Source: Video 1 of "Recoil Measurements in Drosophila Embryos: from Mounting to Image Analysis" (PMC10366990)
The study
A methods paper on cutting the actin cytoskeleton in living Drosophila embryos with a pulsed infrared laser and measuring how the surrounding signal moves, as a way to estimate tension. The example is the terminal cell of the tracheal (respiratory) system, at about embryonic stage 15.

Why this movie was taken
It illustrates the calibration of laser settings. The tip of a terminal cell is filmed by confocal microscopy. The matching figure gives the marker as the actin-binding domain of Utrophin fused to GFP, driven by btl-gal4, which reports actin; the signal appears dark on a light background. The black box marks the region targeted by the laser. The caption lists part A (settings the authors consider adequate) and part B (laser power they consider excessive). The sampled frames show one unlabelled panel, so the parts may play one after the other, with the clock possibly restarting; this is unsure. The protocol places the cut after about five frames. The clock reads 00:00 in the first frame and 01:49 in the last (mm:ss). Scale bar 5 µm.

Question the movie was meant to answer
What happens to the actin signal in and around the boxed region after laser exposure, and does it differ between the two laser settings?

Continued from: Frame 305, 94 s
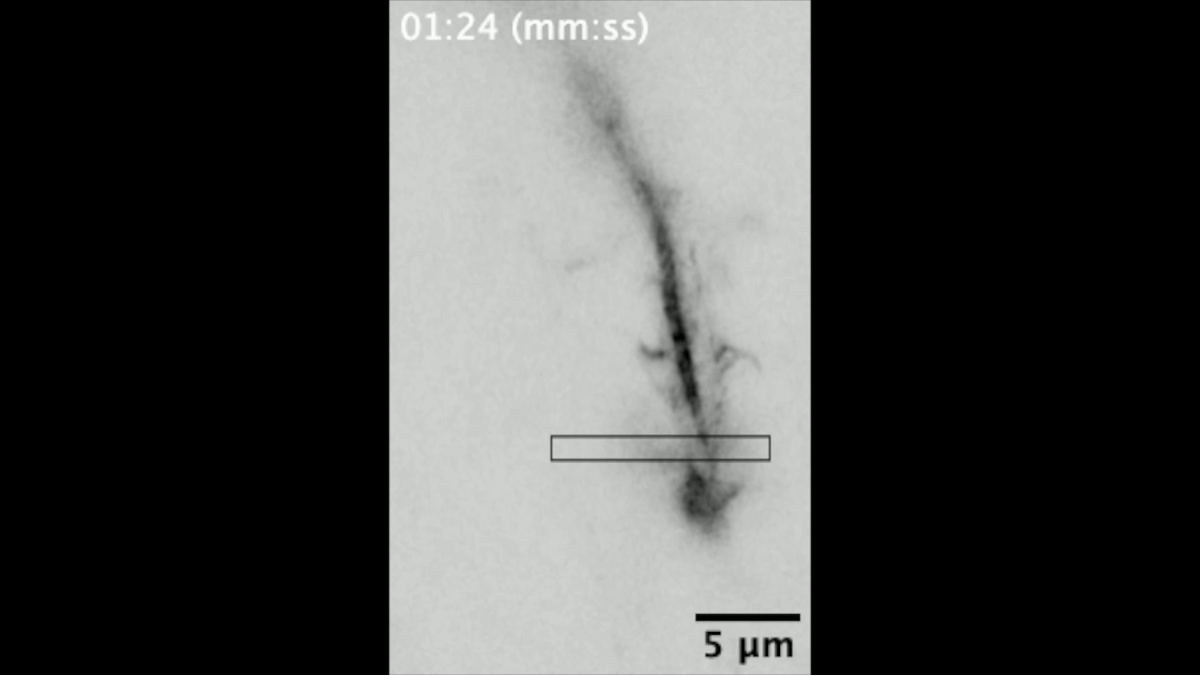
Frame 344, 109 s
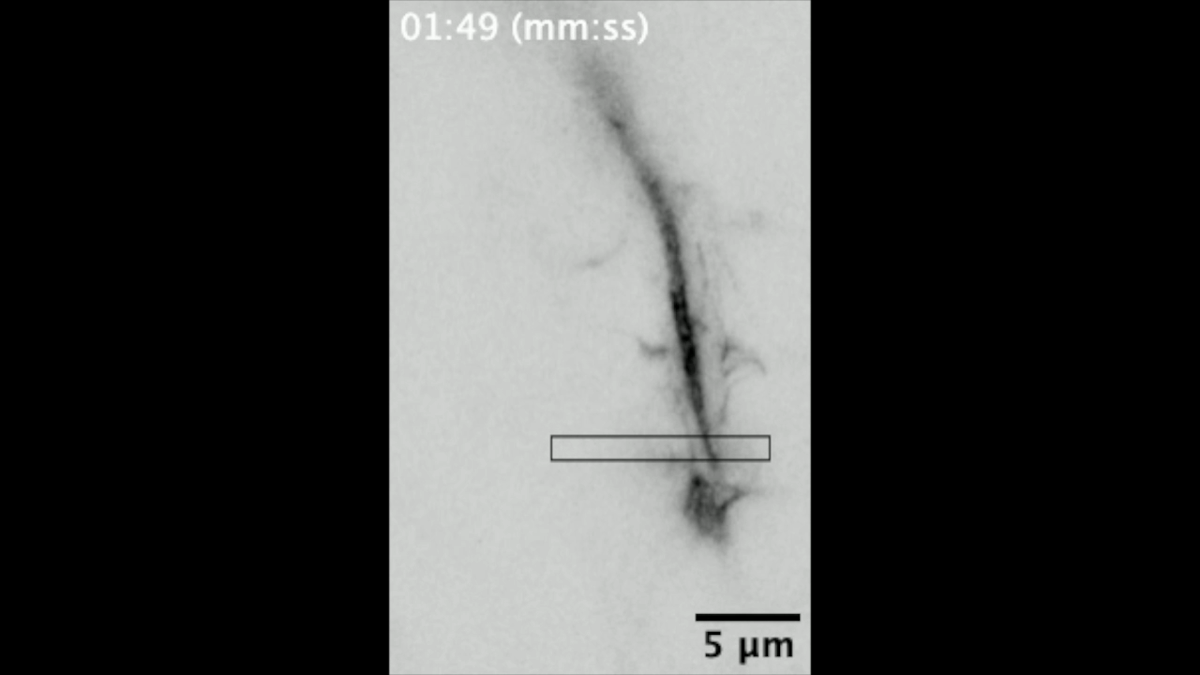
The terminal cell is partly rebuilding, or again revealing, actin continuity across the wound. By 01:49 the cable's taper is denser and crosses the box to just past its far edge, roughly 1 µm further than at 01:24. It ends almost level with the near margin of the tip clump but about 1 µm to its side, and only a fainter strand continues past the clump. About half of this gain is present by 01:35, before the proximal cable sharpens and the hooked protrusion blurs from 01:38; focus may contribute to the rest. The taper stays extended at 01:49 as that focal change partly reverses, which favours some real assembly or realignment along surviving cortex.

The tip's actin resolves into separate strands with a slender, possibly longer spike. The rounding at 01:24 was therefore probably partial defocus rather than loosening. The haze beside the box has thinned, but over tens of seconds. Freely diffusing protein would be expected to spread much faster, so the signal was probably bound or confined, in damaged cell material or out-of-focus membrane.

The two exposures differ mainly in the first seconds: part A showed shortening confined mostly to the cable's distal end, whereas part B showed transient swelling and a lasting outward shift of tip actin that obscure any tension-driven recoil.

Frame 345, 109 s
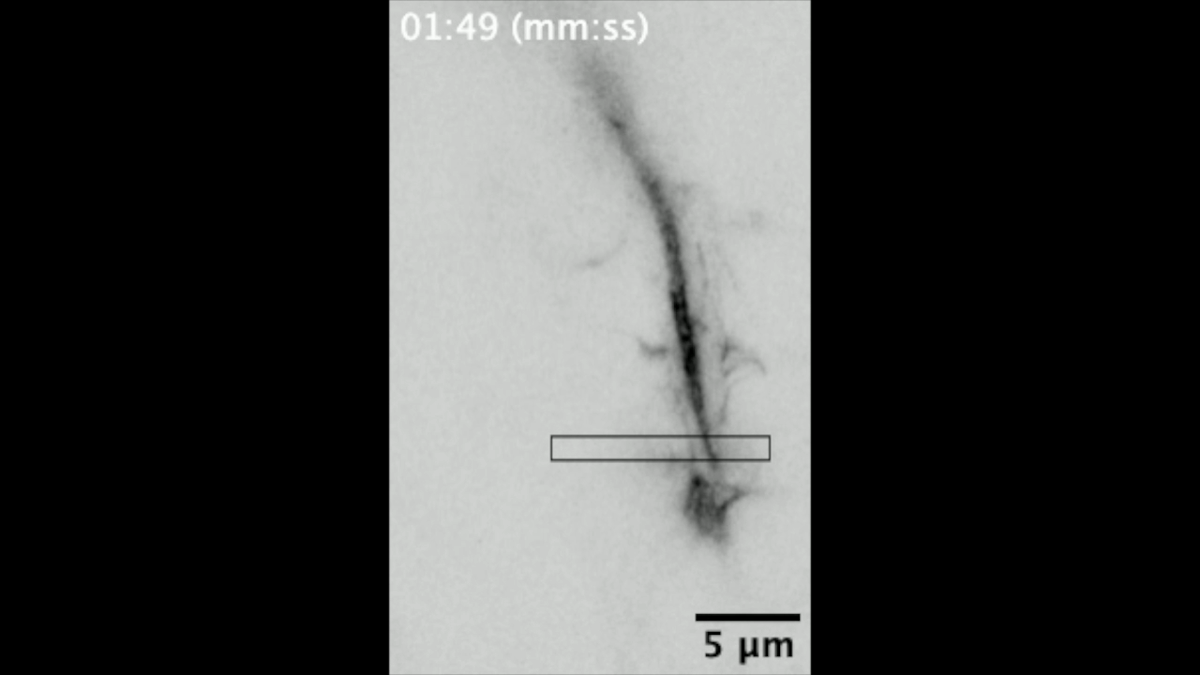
The terminal cell shows no change, because both frames carry the same clock time, 01:49. The cable's taper, its end beside the tip clump, the tip's spike and the flank filopodia all match, so this is the final image being held, not evidence that the wound has stabilised.

The recording therefore ends about 45 seconds after the stronger exposure, with a dense strand across the box but no visible dense junction with the tip actin. Reassembly, surviving cortex and focal shift remain unseparated. Because part B hits the same cell, already cut once, its response reflects that history as well as laser power.

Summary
The tracheal terminal cell extends a branch built around an axial actin cable, which probably encases its subcellular tube further back. Cortical actin, tip actin and filopodia surround the cable, all reported by Utrophin-GFP. Up to 00:11 the cable ran into the laser box while filopodia remodelled. By 00:14 it was severed and its dense end lay about 3 µm nearer the cell body, then barely moved by 00:16, as expected of a tensed, viscoelastic structure. The cable behind the new end, the flanks and the tip stayed within about 0.1 µm, so the shortening was local. From about 00:36 to 00:53 dense actin narrowed the gap from both sides.

Part B continues with the same cell and opens at 00:56, at a different depth and perhaps after a longer pause than the clock shows. A thin strand then nearly spanned the first cut. Between 01:02 and 01:04 the stronger exposure replaced the distal actin with a broad haze, which largely collapsed by 01:07. The dense cable end was then back near its starting place, but the thin strand was gone and a dense tip clump lay further out. By 01:49 the cable's taper crossed the box and ended beside the tip clump without a visible dense junction.

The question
The movie answers this partly. With adequate settings, about two thirds of the signal is lost from the box and the proximal cable end shortens within about three seconds, while the tip and flank filopodia hold their places (00:11 to 00:16). Loss on the cell-body side only, with a thickened stump, supports tension release, but direct loss of actin may account for part of it. With excessive power, signal spreads to about twice the branch width as a pale-centred haze, suggesting cavitation or swelling. Within three seconds the dense cable returns to about its starting position, while dense tip actin stays roughly 1–1.5 µm further out (01:02 to 01:07). Displacement there cannot be read as tension alone. The contrast in the first seconds is clear. Its cause and the repair are not, because there is one cell, already cut once, imaged in a shifting focal plane at intervals too long for initial recoil speed.

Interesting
1. The first response was lopsided and local: the cable's distal end shortened while the tip and the cable further back barely moved. The tip may be anchored by adhesions, and the cable may be anchored along its length. I am fairly confident of the pattern, less of its cause. Cutting at several positions, with integrin function reduced, would test anchorage.

2. Actin returned to the first wound within about 40 seconds on the clock, without a dense repair band. A similar optical section held only faint strands at 00:16 but a nearly continuous strand, with about twice the box signal, at 00:56. This could mean rapid rebuilding or alignment along surviving cortex. Confidence is moderate that actin returned and low about how and how fast, because depth changed and the clock may hide a pause. Fast volumetric imaging with a membrane marker, photobleaching of the strand and formin or Arp2/3 inhibition would separate assembly from survival.

3. The tip survived the overpowered exposure, with a displaced, dense actin clump by 01:07 and separate strands with a spike by 01:49. Actin may have been driven outward and compacted, then reorganised. Confidence is moderate in the displacement and low in the cause, since defocus contributes. Imaging membrane, myosin and calcium together, plus a dye-entry test for rupture, would help.

